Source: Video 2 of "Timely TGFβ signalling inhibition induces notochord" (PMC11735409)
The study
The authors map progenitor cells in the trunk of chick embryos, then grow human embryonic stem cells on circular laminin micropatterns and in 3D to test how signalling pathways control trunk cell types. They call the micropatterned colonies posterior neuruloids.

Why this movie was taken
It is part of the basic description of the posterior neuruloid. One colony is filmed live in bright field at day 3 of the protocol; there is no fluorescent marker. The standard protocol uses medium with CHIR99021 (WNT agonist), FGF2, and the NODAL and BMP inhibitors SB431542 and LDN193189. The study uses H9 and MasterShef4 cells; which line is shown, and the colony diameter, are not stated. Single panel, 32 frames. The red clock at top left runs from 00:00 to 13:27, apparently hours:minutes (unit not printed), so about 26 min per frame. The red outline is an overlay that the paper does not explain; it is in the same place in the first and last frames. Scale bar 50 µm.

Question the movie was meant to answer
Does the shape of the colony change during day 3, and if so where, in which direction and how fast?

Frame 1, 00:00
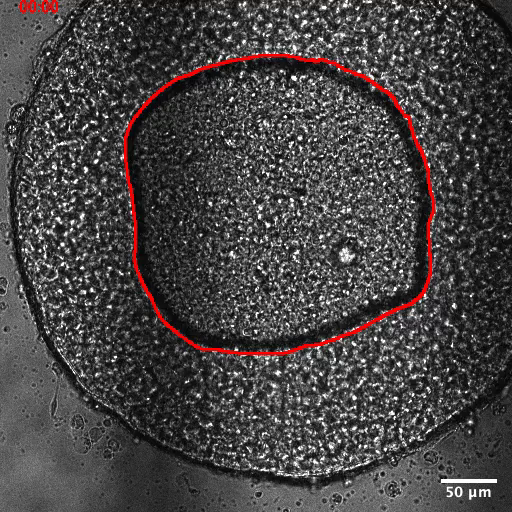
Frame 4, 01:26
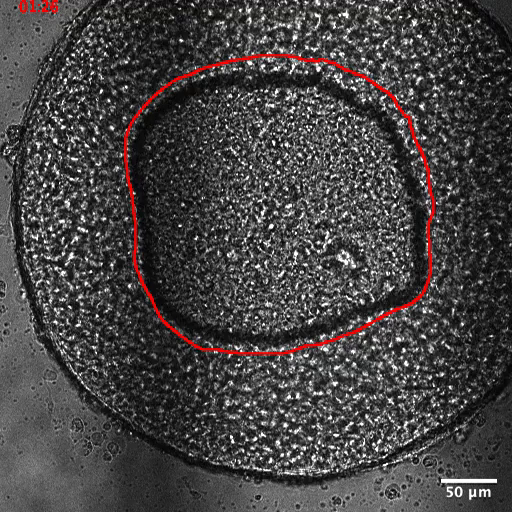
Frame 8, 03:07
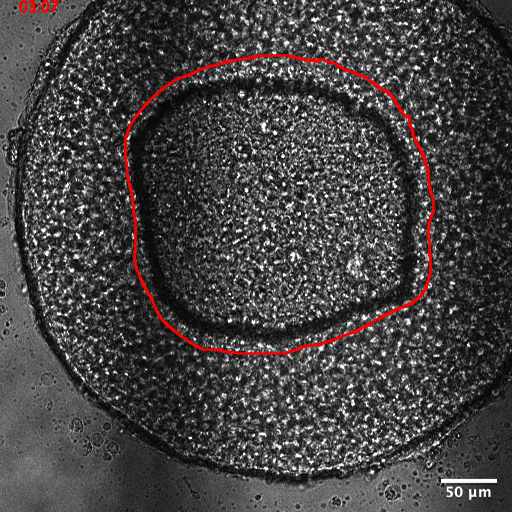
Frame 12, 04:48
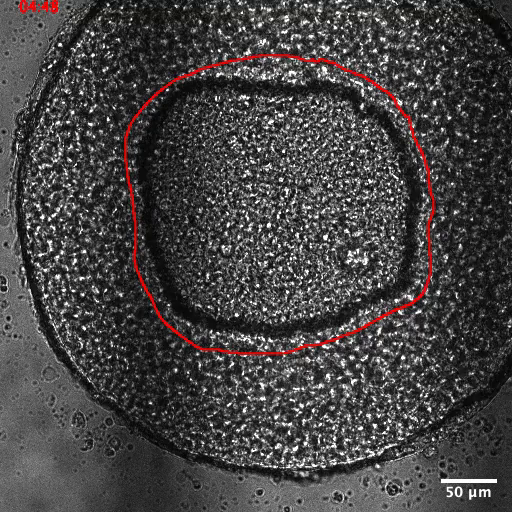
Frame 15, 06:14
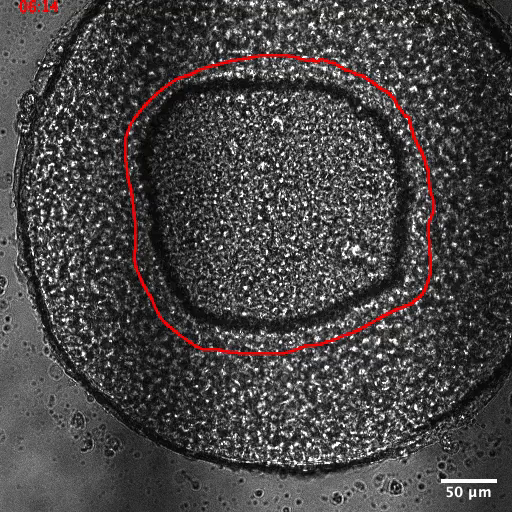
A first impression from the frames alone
Closure is lopsided: the ring widens much more below than on the far flank, so a radially symmetric disc gains a preferred direction. Seen: the rim moves about 60 µm at the lower corner on the clump's side but only 15-20 µm at the opposite upper corner. By eye from the sheets, ring width grows by roughly 30 µm on the lower side and by about half that or less on the flank away from the clump, where the outer margin also retracts. The remaining centre ends up closer to the stubborn corner. Known: the disc and the medium impose no in-plane direction. Inference: the colony may break symmetry spontaneously during day 3, giving one dominant side of thick tissue, which would matter for a trunk model that should form an axis. Uneven seeding, laminin or attachment could produce the same bias.

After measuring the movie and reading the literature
The doughnut-shaped tissue closes unevenly, off centre
In the one colony filmed, over about 13 hours the central hole of a disc of human stem cells shrinks by half, but its rim moves about four times farther at one corner than at the opposite one, so the hole drifts off centre.

What cannot be tested comes first. There is one live colony, its right and top edges are cropped, nothing is labelled, and dish orientation is unknown. Cause is therefore open; only the shape change is measured.

The colony is a doughnut: a thick folded ring round a thin floor. In this colony (1 of 1 filmed) it does not close evenly. After subtracting small stage drift, the inner rim moved 55 µm at the lower right and 13 µm at the upper left, mean 34 µm. Ring width grew 22-33 µm along the lower side and 6-14 µm along the left and upper-left flank. The outer margin also crept inward, most on the left, so tissue there shifted more than it widened. Using only margins that are directly seen, the lower-minus-left width difference climbed almost steadily from 7 to 26 µm. The hole's offset from the fitted centre rose from 10-13 to 23-27 µm under four fits. The first reader's observation holds.

Three results limit the inference. The ring was already uneven in frame 1 (98-126 µm). The upper right also widened, by about 23 µm, so the flank that lags is the exception rather than one side being dominant. And the direction of fastest closing, weak in the first third, turned by about 65 degrees between the second and third thirds. The film shows an uneven ring becoming more uneven, which fits amplification but not a clean start from symmetry.

Supplementary Video 1, a fixed colony made the same way (1 of 1), has a hole 8.5-9% of diameter off centre and a ring more than twice as wide, and taller, on one side. There, TBXT excess summed through depth follows tissue width (r about 0.9), though raw red in single planes correlates only at 0.16-0.45, and signal loss with depth may contribute. Other colonies in Extended Data Fig. 3f have near-central holes, so strong lopsidedness is not universal.

The paper reports inward movement of about 4 µm per hour; here that matches only the fastest sector, the mean being 2.5. The passages read do not describe lopsided closing. Its figures show uneven folds and 2-3 TBXT clumps, and the authors defer clump spacing. The nearest paper opened describes the same edge-to-centre annular folding (PMC7927627); only the measured unevenness is added.

Best reading: ordinary local variation in a folding ring (about 60%). Intrinsic choice of one side (about 23%) or an outside bias (about 14%) remain possible. Filming many whole colonies with recorded orientation, then staining the same ones for TBXT, would decide.

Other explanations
1) Intrinsic symmetry breaking giving one dominant side (about 23%). For: steady growth of the width difference; in the fixed colony TBXT excess follows tissue width round the hole (r 0.91; 0.88 when divided by SOX2 signal). Against: 1 live and 1 fixed colony; ring uneven at start; upper right widens too; direction turns about 65 deg between the second and third thirds; the paper's 500 µm colonies carry 2-3 clumps, not one pole.
2) Extrinsic bias from seeding, laminin, neighbours, tilt or flow (about 14%). Cannot be tested: neighbours and dish orientation are not given.
3) Measurement artefact (about 3%). Against: debris nearly still, width difference uses seen margins only, result stable across four fit arcs. Cropping prevents a full angular profile.
4) Corner rounding by line tension: displacement vs initial radius r=0.22 and circularity falls 0.955 to 0.942; disfavoured.

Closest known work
Nearest opened: PMC7927627 (passages): micropatterned hPSC colonies fold from the edge to the centre as an annulus, T+ outside and SOX2+ inside, size-dependent; same kind of folding. What is left as new: measured unequal closing speeds and growing off-centring in one colony. PMC11735409 (source, opened): closure and multiple clumps, not lopsided closure. PMC10369253 (opened, passages): CHIR+SB on 350 µm discs, ring or bell-shaped protrusions filmed on day 3, shape depends on seeding density; no off-centre closure in passages read. PMC6176930 (opened, passages): mouse ES cells, T+ cells at only one end of an ellipse in 40% of cases, tied to local density; no folding ring. PMC13341112 (abstract only): neural tube closure organoids.

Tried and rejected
Disc outline that locked onto speckle at right/top (its offset did not grow). Upper-right detection is partly noisy in frame 1, so the final test uses left and lower margins only. Phase correlation of background failed; debris templates used instead. Stage drift, whole-disc movement and corner rounding tested and rejected. My earlier wording that the offset 'triples', that the direction simply wanders, and that the TBXT correlation is only weak did not survive a check and is corrected here. Delayed-inhibition movies have no comparable hole.

